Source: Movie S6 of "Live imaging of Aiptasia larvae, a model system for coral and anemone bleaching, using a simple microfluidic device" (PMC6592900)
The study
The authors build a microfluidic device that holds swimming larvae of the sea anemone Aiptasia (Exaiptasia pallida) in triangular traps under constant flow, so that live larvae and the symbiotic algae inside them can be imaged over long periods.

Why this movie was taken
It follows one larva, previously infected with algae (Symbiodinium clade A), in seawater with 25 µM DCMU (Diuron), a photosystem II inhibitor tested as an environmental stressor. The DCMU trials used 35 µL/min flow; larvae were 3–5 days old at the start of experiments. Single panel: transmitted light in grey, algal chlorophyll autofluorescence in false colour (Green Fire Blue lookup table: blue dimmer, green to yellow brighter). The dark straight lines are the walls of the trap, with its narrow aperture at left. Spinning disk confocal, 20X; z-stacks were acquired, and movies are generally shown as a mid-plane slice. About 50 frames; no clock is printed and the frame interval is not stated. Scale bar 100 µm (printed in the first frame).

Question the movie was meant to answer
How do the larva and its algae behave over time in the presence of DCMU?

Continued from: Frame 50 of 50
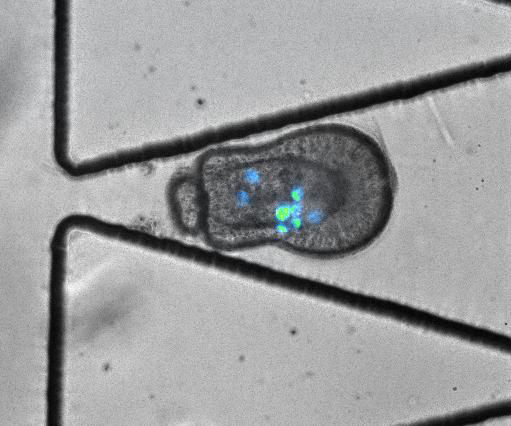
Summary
The *Aiptasia* larva and its algae form a partnership in which endodermal host cells normally house the algae and exchange nutrients for sugars. DCMU blocks electron flow out of algal photosystem II, which should reduce carbon fixation; whether it also produces reactive oxygen is unsettled [PMC5628609]. The movie prints no clock, but the authors place the expulsion, seen in frame 19, at 95 min. Frames are therefore about five minutes apart and the movie spans roughly four hours.

In frames 1–18 (to about 90 min) the larva repeatedly waisted, shortened, relaxed and swung about its oral end, probably through epitheliomuscular contraction and ciliary thrust. About twenty algae stayed inside. In frame 19 about a dozen lay just outside the mouth while about seven remained visible within. Nearly all those outside had gone by frame 20.

From frame 21 to 50 usually seven to ten algae stayed visible, despite strong contractions at frames 22, 29–30 and 37. They recurred in two main sets as the larva rolled, suggesting attachment to the gut lining. Chlorophyll fluorescence persisted, and the larva was still moving at frame 50.

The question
The movie answers this partly. It shows clearly that this larva in DCMU stayed intact, contractile and motile through frame 50, and that it lost about half its visible algae in one episode between frames 18 and 20, with the algae outside the mouth in frame 19. This is bleaching by loss of cells: the expelled algae were whole and fluorescent, and those retained showed no clear pigment loss (frames 28, 41 and 50), since their dimming reversed as the larva rolled.

It cannot show that DCMU caused the expulsion. Larvae in plain seawater in the same study also roll, form waists and change length, so those behaviours are not DCMU effects; their 20-minute movies are too short to set a normal expulsion rate. Each frame seems to combine several exposures over limited depth, making counts and brightness approximate. Fluorescence does not measure photosynthesis, and five-minute sampling hides single contractions and turns.

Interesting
First, one episode removed about half the algae, yet later strong contractions expelled none visibly. The larva may have held a loose luminal pool and an anchored endodermal pool. I am moderately confident; release from host cells between frames is the alternative. Labelling host membranes and symbiosomes, then imaging full stacks before and after expulsion, would test this.

Second, the retained algae kept their neighbours through repeated rolls (frames 24 and 26, 31 and 34, 46 and 50). Untreated larvae turn in well under a minute, so many turns probably separated these matching views. I am fairly confident they are held in place, but not that they are intracellular. Tracking them in three dimensions against labelled endodermal nuclei would distinguish host cells from mucus. The mouthward trio's change after frame 47 could be followed in the same way.

Third, the expelled algae stayed grouped and sharp in the aperture in frame 19 despite the flow, and had not gathered unusually near the mouth in frame 18. They may have left bound in mucus. I have low confidence. Faster imaging with a mucus label and inert beads in the cavity, in treated and untreated larvae, would show how they are carried, whether expulsion is selective and whether DCMU makes it more frequent.

